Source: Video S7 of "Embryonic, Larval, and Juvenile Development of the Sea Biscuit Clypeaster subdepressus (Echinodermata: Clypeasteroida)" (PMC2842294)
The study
The authors obtained gametes from wild adults collected in Brazil, fertilised the eggs, raised the embryos and microalgae-fed larvae in filtered sea water, and documented development from fertilisation to the juvenile.

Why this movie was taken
It is part of the basic description of the change from larva to juvenile. Advanced pluteus larvae, which carry the developing juvenile (the rudiment) inside the body, were moved to petri dishes with filtered sea water and a few sand grains. The animals are untreated, and no stain or fluorescent marker is described; colours are those of the video image. Videos were made with a digital camera on a compound microscope or a stereomicroscope; which one was used here is not stated. Single view on a dark background. The printed labels ("15x" near the start, "1x" at the end) appear to be playback speeds, so speed is not constant. No clock or scale bar is seen in the two frames checked, and both are very dark. Frame interval is not given.

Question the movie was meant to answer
How do the shape, tissues and movements of the animal change during metamorphosis, and over what time?

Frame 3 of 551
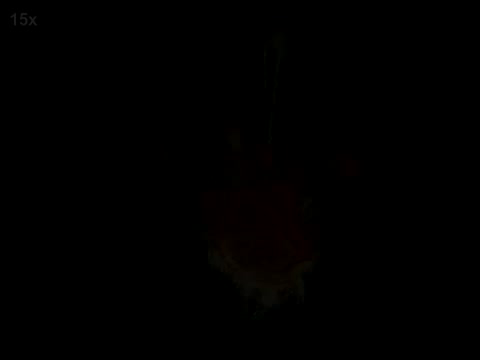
The subject is a sea biscuit at the change from swimming larva to bottom-living juvenile. A pluteus is built for plankton: slender arms, stiffened by calcite rods and edged with ciliated bands, swim and gather microalgae. In echinoids generally, the juvenile grows inside it as a rudiment on the left side, where an ectodermal pocket, the vestibule, meets the left hydrocoel, the source of the water vascular system and the first tube feet. When a competent larva meets a suitable cue, perhaps the sand grains here, the rudiment everts and the larval epithelium collapses onto what becomes the juvenile's aboral side. Because the juvenile is largely prebuilt, this can be quick; the movie asks in what order, and how fast, the tissues are rearranged.

The animal already has a dense, pigmented body, with one long, thin, paired process still projecting from one side, probably a larval arm or its exposed skeletal rods. Smaller pigmented spots nearby may be tissue on other arms. Short, paler projections fringe the opposite side and could be tube feet or spines of the emerging juvenile. Larval and juvenile parts thus probably coexist, but the frame is too dark to tell whether eversion has begun, and a single frame cannot show movement.

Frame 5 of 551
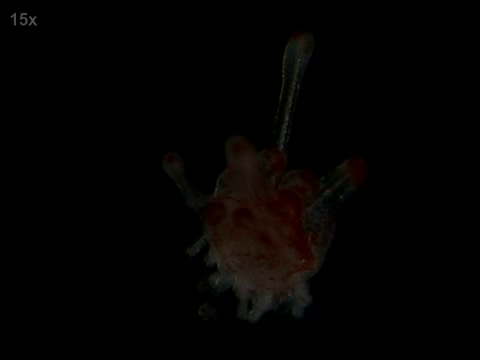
The animal is already in metamorphosis, with juvenile structures working outside a body that still carries larval arms. The video's fade-in, not a tissue change, now reveals a cluster of blunt, pale projections beyond one side of the body, probably tube feet and spines of an at least partly everted rudiment. A rounded knob apart from this cluster may be the disc of an extended tube foot whose clear stalk is not resolved.

On the opposite side, the "paired process" I described is a single arm: transparent epithelium around skeletal rod material, swollen and pigmented at its tip. Shorter arms and rounded lobes also bear red tips, where pigment cells (echinochrome-bearing in other echinoids) are probably concentrated. The lobes need not be arms in retreat: competent swimming larvae filmed in the same study already carry rounded, pigment-capped lobes between full-length arms. The long arm tilts slightly and the animal shifts, perhaps pulled by tube feet or simply drifting; no arm visibly shortens yet.

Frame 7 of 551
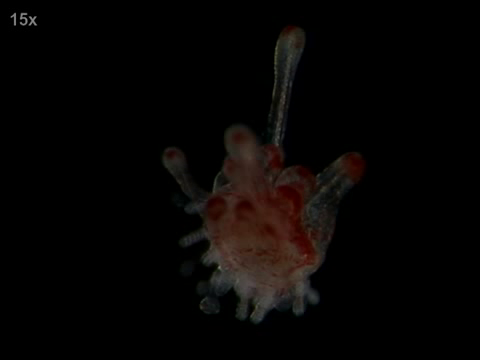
The juvenile's appendages are moving on their own while the larval arms hold their length, so control of movement seems to be passing to the juvenile before the larval body has been dismantled. A short, rigid projection beside the body swings outward and shows regular cross-banding, as expected of a juvenile spine built from a perforated calcite lattice. Another pale projection becomes visible near the base of the adjacent arm. Muscles at the spine's base probably swing it, although further eversion or a slight roll of the body could also expose more of it.

The isolated knob is very probably a tube-foot disc, as I suggested: a clear stalk linking it to the body came briefly into view. In echinoids, fluid pressure in the water vascular system extends such feet and stalk muscles bend or shorten them. Nothing here shows it gripping a surface. The brighter red reflects the continuing fade-in, not pigment gain.

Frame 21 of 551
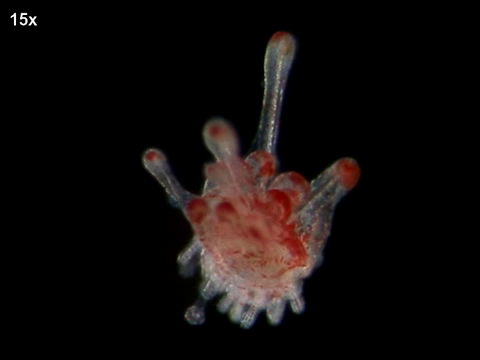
The juvenile's spines are now moving independently, which suggests that working muscles at their bases act while the larval body is still standing. The cross-banded spine beside the body swings from roughly sideways toward the spine-bearing margin. Spines along that margin splay and regroup at different moments, so body roll alone cannot explain their motion. The juvenile's fluid-driven system is holding too: the tube foot stays extended, its clear stalk now plainly joined to the disc, though nothing shows it gripping.

The larval side has not visibly collapsed. Four arms keep about their earlier length, and their small changes in spacing fit a slight roll of the body. Bright, beaded rods still stiffen the long arm and probably prop its epithelium open; paired rods also show inside the stout red-capped arm on the flank. The short, clear lobes with pigmented caps show no resolved rods. They are probably the ordinary rounded lobes of the larval body, which swimming larvae of this species already have, rather than arms already retracted. The thin, nearly unpigmented arms of such larvae are not recognisable here, so they may have been drawn in or be hidden.

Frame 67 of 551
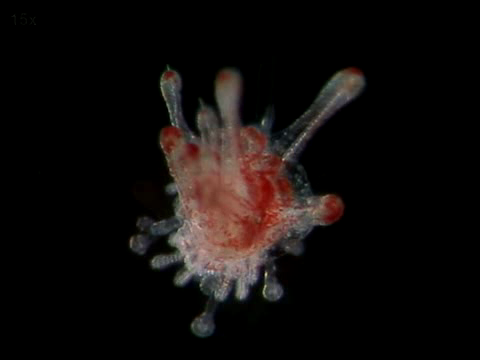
The juvenile is putting more of its water vascular system to work while the larval arms start to lose their covering. First one tube foot was out, then a second round disc extended from the opposite flank and another came and went among the spines; now several stalked discs reach out around the margin. Each is probably inflated by fluid and pulled back by stalk muscle, perhaps searching for a surface, though none visibly grips. Meanwhile the body rocks, so one arm repeatedly looks shorter and then recovers, without truly retracting.

The movie then dissolves to a later shot, with an unknown gap and a new orientation. Fine points now project beyond the tips of two arms: probably bare calcite rods, exposed as the epithelium draws back toward the body. The longest arm remains nearly full length, so this retraction seems early and uneven. The pigmented lobes look flatter, but the turned body could explain that.

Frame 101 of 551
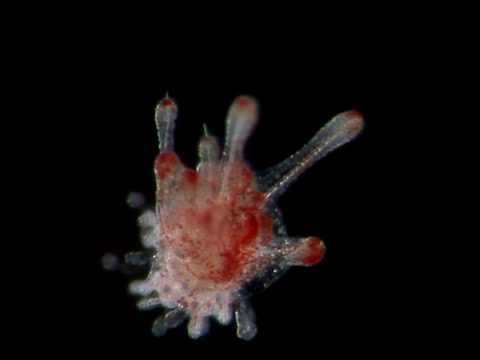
The juvenile keeps cycling its tube feet while the larval body stays largely standing, so locomotor activity runs well ahead of dismantling. The long lower foot stays out at first, then shortens until its disc sits among the spines; the foot beside it draws in and extends again, and other discs reach out from the opposite flank. Because these feet act out of step, each is probably inflated and withdrawn locally, although rolling of the body also changes how long they look. None clearly anchors.

Larval retraction is slow and uneven. Rod points still project from two arms, and the one on the short middle arm stands out more clearly, which fits epithelium slipping down a fixed rod, though sharper focus would also bring it out. The outer arm looks stubbier, but the longest has not shortened measurably.

Straight, bright rods still stiffen the short red-capped arm on the flank, which was one of the four standing arms in the earlier shot. The rounded red lobes beside the body remain a different thing: no rods are resolved in them.

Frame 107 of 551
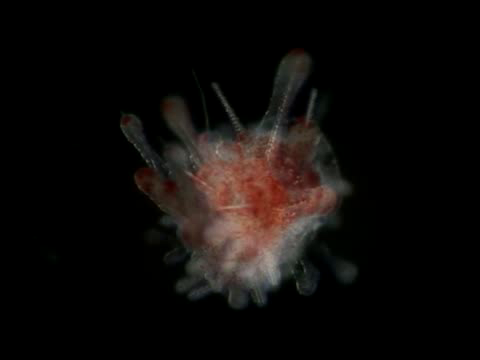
The larval arms have lost much more of their covering by the later shot that now fades in over this one. Two or more beaded calcite rods, and a finer filament that may be another rod, stand free of any visible epithelium above a compact, dark-pigmented mass. The arm tissue has probably drawn down its rods and gathered on the body, leaving the skeleton behind, as in other echinoids. An unknown stretch of time was skipped, so this gives an order, not a rate, and the epithelium was not seen sliding off. The fleshy arms still visible mostly belong to the outgoing shot, so covered arms and bare rods should not be read as coexisting here.

Before the change, the juvenile extended its lower tube foot a little further and the body then rolled, swinging the long arm without clearly shortening it. Stalked discs also appear in the incoming shot, so the water vascular system still works while the larval tissue collapses.

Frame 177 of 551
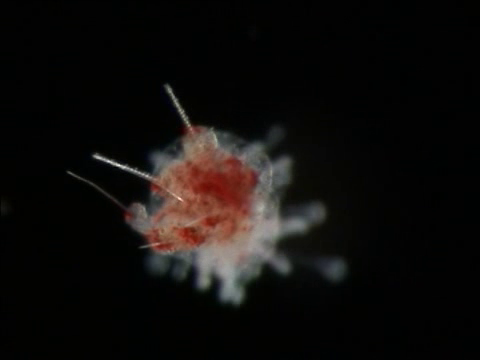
The larval arms have now collapsed to stumps on the body, and their tissue appears to have been drawn in rather than cast off. One thick bare rod and the fine filament each rise from their own short, pale knob with a pigment cap at the exit point. The cap, once at the arm tip, has probably travelled down the rod as the epithelium contracted, perhaps by actin-based shortening as proposed for other echinoids. The other thick rod has no resolved knob: it leaves the edge of the pigmented mass beside a small pigment spot, and when the body turns its inner part appears lying across the mass. That arm may have collapsed further than the others, so retraction is still uneven.

The gathered larval tissue forms a lobed, pigmented mass opposite the crowded spines and tube feet, as expected if it is settling onto the juvenile's future aboral side. A clear, speckled layer bulges around it, either juvenile epidermis or stretched larval epithelium.

Within this shot the knobs do not measurably shrink. The rods mostly swing with the rolling body, while tube feet extend and withdraw on different flanks, without visible anchoring. Softer focus, not fusion, later blurs the spines.

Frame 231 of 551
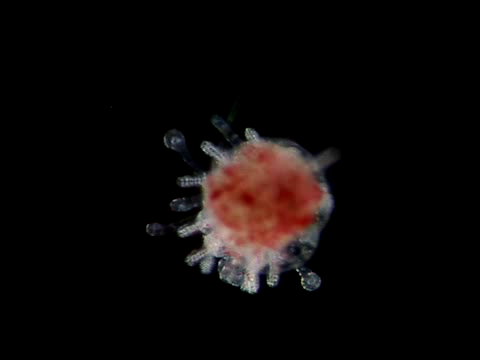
The larval arms no longer exist as separate stumps: after another cut that skips an unknown time, their tissue forms one compact, rounded pigmented cap, and the clear knobs around the rods have gone. Contraction has probably continued until the arm epithelium merged with the collapsed body covering. The darkest patches may be pigment cells from the former arm tips.

The cap now faces the viewer with cross-banded spines and tube feet radiating from beneath it, which supports larval tissue settling on the future aboral side. Several bare rods still project early in this shot, then shorten and blur as the body turns. A soft-focus rod and a trace of the fine filament persist, so this is mostly foreshortening, and shedding or breakage is not shown.

The tube feet keep working: one beside the upper spines lengthens its stalk late on, while others withdraw or reappear. The clear, speckled flank still bulges, so the body wall is not yet uniform.

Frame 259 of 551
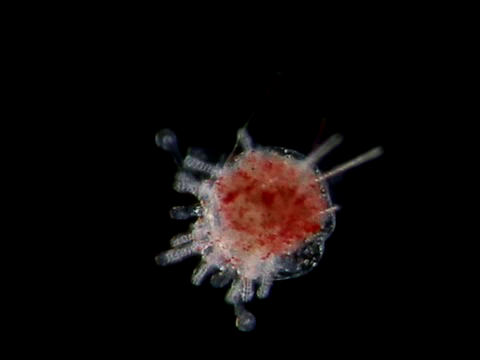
The juvenile's spines and tube feet keep working beneath a larval cap that has stopped changing on this timescale: the cap holds its width and its darkest patches hold their places. Tissue collapse thus looks much slower than the appendage movements, though playback may not be uniform.

The calcite rods are still in place. Three stand out again from the cap's flank, vanish or shorten as the body rocks, then return, so their earlier loss was foreshortening and focus, and the skeleton has not yet been shed. Sharper focus also resolves the cap's pigment into small separate spots, probably individual pigment cells, some scattered toward the spine bases.

The clear bulge is a thin, continuous epithelium over a space containing bright granules, perhaps loose cells or skeletal fragments. Its position beside the rods makes unretracted larval body wall plausible, but it does not shrink here.

One tube foot stays extended while a flank foot withdraws and another reaches out below; spines bunch and splay, with no clear anchoring.

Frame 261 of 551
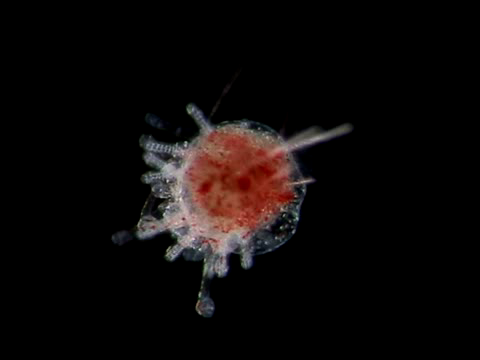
The juvenile redistributes its tube feet while rolling beneath an otherwise unchanged cap. The lower foot lengthens its stalk steadily over both steps, and its disc moves clear of the neighbouring spines, so fluid is probably being pushed into it. Meanwhile the foot that had stayed out on the upper flank is no longer there after a single step, either drawn in or swung away; the faint foot that remains near that place is a different one, out of focus and already present before. Another disc appears at mid-flank and is gone a step later, and one farther down stays out. Independent inflation and withdrawal still fit, with no clear anchoring.

The calcite rods converge until two overlap, and the base of one now crosses the cap. At the same time, the cap's dark patches shift away from its upper edge while keeping their spacing. Both fit that edge tipping toward the viewer, so the rods need not be moving within the tissue.

One spine shows small pigmented spots along its shaft, probably pigment cells in its epidermis. Pigment therefore does not mark larval tissue alone. The clear bulge persists without visible shrinkage.

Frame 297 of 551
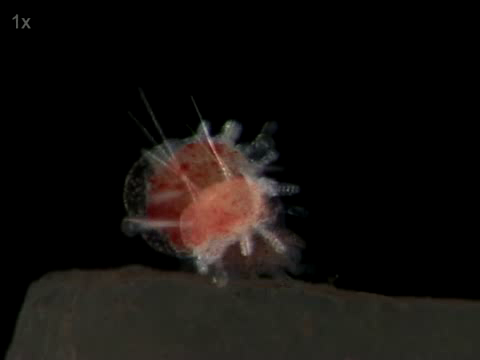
The juvenile's spines and tube feet keep cycling, but its new orientation should not be read as one continuous turn. Between two successive frames, early in this stretch, the cap pattern, rods, filaments and clear bulge all jump together by about 125 degrees while the image brightens; steps on either side turn the body by only a few degrees. The recording was therefore probably interrupted, or the animal repositioned, rather than the juvenile spinning itself. After the jump the body does roll: the rods swing across the cap, foreshorten as they point at the viewer, and come out on the far side near the bulge. What drives this (tube feet, spines, residual cilia or water movement) is not visible.

Three fine filaments beside the thick rods show that several slender rods have survived too. Spines ring much of the cap's margin, further supporting its position on the future aboral side. One tube foot on the upper flank reaches far out, is withdrawn and reaches out again.

A later shot then begins to fade in, after an unknown gap, with the animal beside what is probably a sand grain. Bare rods rise on the side away from the grain, while faint appendages lie toward it, suggesting oral-side-down posture with some larval skeleton retained. The overlapping shots hide its outline and any grip. The 1x label suggests coming movements play in real time; earlier ones were probably accelerated.

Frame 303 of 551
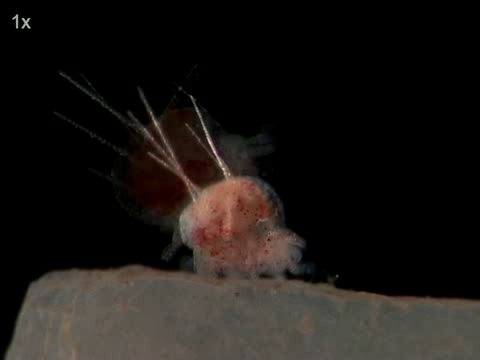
The juvenile in the later shot sits with its spines and tube feet against the sand grain and its larval remnant facing away, the posture expected if it has taken up bottom life. Paired bare rods still rise from the domed upper side. Their bases stay fixed relative to the grain while the earlier shot fades, so the animal is holding still, perhaps anchored by tube-foot discs, though no grip is resolved.

As the overlap clears, the body proves tall, with pigment cells scattered over both its upper and lower parts and a spotted, appendage-bearing lobe on one flank. A thin clear layer still rims part of the dome, probably larval body wall not yet drawn in. In Paracentrotus, too, newly formed juveniles begin to crawl while still bearing remnants of the larval arm rods on the side away from the substrate [PMC9664562], so this overlap of stages is not peculiar to the sea biscuit.

In the fading shot, the animal keeps rolling, its rods swinging together with the cap.

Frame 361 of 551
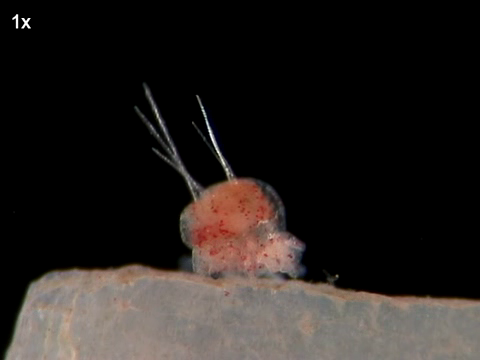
The juvenile stays attached to, or at least braced against, the sand grain while larval tissue rides above it. Its base keeps the same place for most of the interval; then the dome and all the rods tilt together slightly toward the appendage-bearing lobe while the base barely moves. That pivot is most easily explained by tube feet or spines shifting the body against a fixed contact, although water movement could also do it. Small projections beneath the lobe change at about the same time, and a pigmented speck in front of the grain drifts sideways. The speck could be a pigment cell in an otherwise transparent tube foot, or loose material.

With the overlap gone, the dense dome, probably collapsed epithelium plus larval gut, is seen to sit on a narrower, paler juvenile base. Pigment cells dot both. The clear bulges and bare rods persist unshortened: at real-time speed, only posture changes, and tissue resorption is too slow to see.

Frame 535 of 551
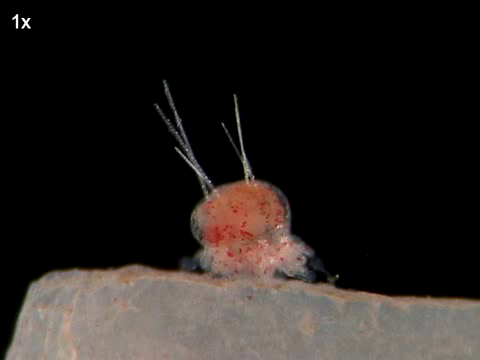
The juvenile now shifts its footing on the grain, and tilting comes before the step. Against the unmoving surface, the dome and rods first lean further toward the appendage-bearing flank while the base stays put; then the base follows, creeping the same way by roughly a tenth of the dome's width, and it has stopped again well before this interval ends. Clear looped appendages reach onto the grain on the leading side as the base moves. Transparent projections extend past the spines there, probably tube feet, mostly once the creep is over, so they may be taking a new hold rather than having pulled the body. Tube feet and spines together remain the likely motors, but adhesion is still inferred, because no stalk is seen taut.

The body also turns: pigment cells on its near face travel about twice as far as the dome's outline. The rods nearer the leading flank swing upright more than the other group, their bases separate, and the clear rim there narrows, so this need not mean tissue contraction. Blunt spines or tube feet replace a smooth wall at the trailing base, through turning or splaying.

The cap's pigment cells largely keep their arrangement and the bare rods their length. The juvenile can work the substrate before larval skeleton or clear body wall is fully lost.

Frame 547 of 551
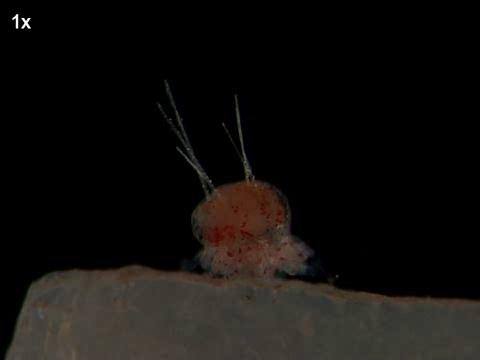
The juvenile holds its position on the grain in this last stretch, so the creeping seen before has paused. The base and dome keep their place against the surface, and the transparent projections still reach the grain on both flanks, as they would if tube feet and spines were bracing the body. A resting stance and steady adhesion would look the same here. The bare rods swing by very little, at most a slight turn or sway of the body, and their bases stay put on the dome. The dimming is the video's fade-out, not pigment loss.

The cap's pigment cells, the clear body wall and the rods show no measurable change. The movie therefore ends with a juvenile that has settled before metamorphosis is complete: its spines and tube feet already work, while collapsed larval tissue and exposed larval skeleton remain on the side away from the grain. Final resorption of the tissue and loss of the rods are not shown, and the cuts leave the total duration unknown.

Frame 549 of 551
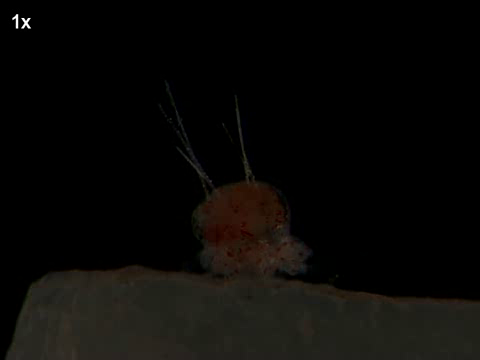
The juvenile does not visibly change: its dome, its base on the grain and the bases of the bare rods all keep their places, and the pigment cells keep their pattern. The pause in creeping therefore continues, although so short a real-time interval cannot separate a firm tube-foot hold from an animal simply resting on its spines. The transparent projections at both flanks, and part of the thinnest rod, drop out of view only because the video is fading to black, so they should not be read as tube feet withdrawing or skeleton dissolving.

This stillness adds no new evidence about resorption. Drawing in the remaining larval body wall and losing the rods probably takes far longer than the seconds or less that pass here, whereas tube feet and spines can act within such times, as the earlier creeping showed.

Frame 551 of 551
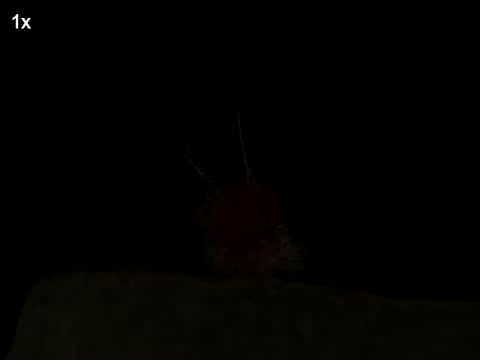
The juvenile does not visibly change before the movie ends: its base stays on the grain and the bases of the brightest rods keep their places on the dome. The fainter rods, the clear body-wall rim and the separate pigment cells disappear only because the fade-out is nearly complete, so neither skeletal loss nor tissue resorption should be read from this.

The last state that can be trusted is therefore a juvenile resting on the grain with part of the larva still on its back. Across the movie, working spines and tube feet came first, then withdrawal of the arm epithelium and its gathering into a cap, while the bare rods outlasted both. That order probably lets the animal hold and move on the bottom before its swimming body is gone. How the rods are finally lost, and how long the whole change takes, this movie leaves open.

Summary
The sea biscuit carries a nearly prebuilt juvenile inside its larva, so metamorphosis pairs quick use of juvenile organs with slower dismantling of larval ones. By frames 5–21 the rudiment was at least partly everted: juvenile spines swung, probably by muscles at their bases, and tube feet extended, probably by fluid pressure, while rod-supported arms still stood. At frame 67, after a cut, rod points projected from two arm tips. In the shot arriving at frame 107, rods stood bare and arm tissue had shrunk to stumps, two of them clear pigment-capped knobs at frame 177. By frame 231 the stumps had merged into a rounded cap, probably on the future aboral side. The sudden new orientation at 271 is probably a further break in the recording. From about frame 297, at 1x, an animal rested on sand with rods still on its back; it tilted from about 350, its base crept slightly at about 410–480, then stayed put until 551. The shots are presumably one animal, but this is not stated. Times are frame numbers only; cuts hide the intervals.

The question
The movie answers this partly. Shape and tissue changes are clear as an ordered series: standing arms (21, 67), stumps on bare rods (177), a compact cap (231–259), and a dome on a juvenile base against sand (361). Movements are the best-documented part: tube feet cycle out of step and spines swing (7–297), then the animal leans and shifts its base on the grain (350–480), although adhesion is inferred. Eversion of the rudiment, most tissue retraction, and loss of the rods are not seen happening. Duration is not answered: there is no clock, playback speed varies, and the cuts skip unknown times. In Paracentrotus the whole change takes 1–2 hours and leaves rod remnants on the crawling juvenile [PMC9664562], but that cannot be carried over to this species as a measured time. If the shots show different individuals, the sequence itself is weaker.

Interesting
1. Larval arms lose their covering unevenly, and pigment caps end up where some rods leave their stumps, while another rod already lacks a knob (67, 177). Each arm may contract on its own from the tip. I am fairly sure of the pattern, not the mechanism. Continuous filming, actin staining and actomyosin inhibitors would test it.

2. A clear, granule-filled bulge persists beside the cap (177–361) while the arms disappear. It may be unretracted larval body wall over loose cells or skeletal fragments. In Paracentrotus, many cells delaminate from the larval epidermis as its folds disappear [PMC9664562], so shed cells are one candidate for the granules. I am confident the bulge persists within shots, but unsure of its identity. Polarised light would reveal calcite; sections and cell-death staining would show tissue and dying cells.

3. Pigment cells concentrate at larval arm tips, yet also dot a juvenile spine and the juvenile base (261, 361). Larval pigment cells might survive and migrate into the juvenile, or the juvenile might make its own. The distribution is fairly clear, the origin unknown. Photoconverting larval pigment cells before metamorphosis and following them would decide.

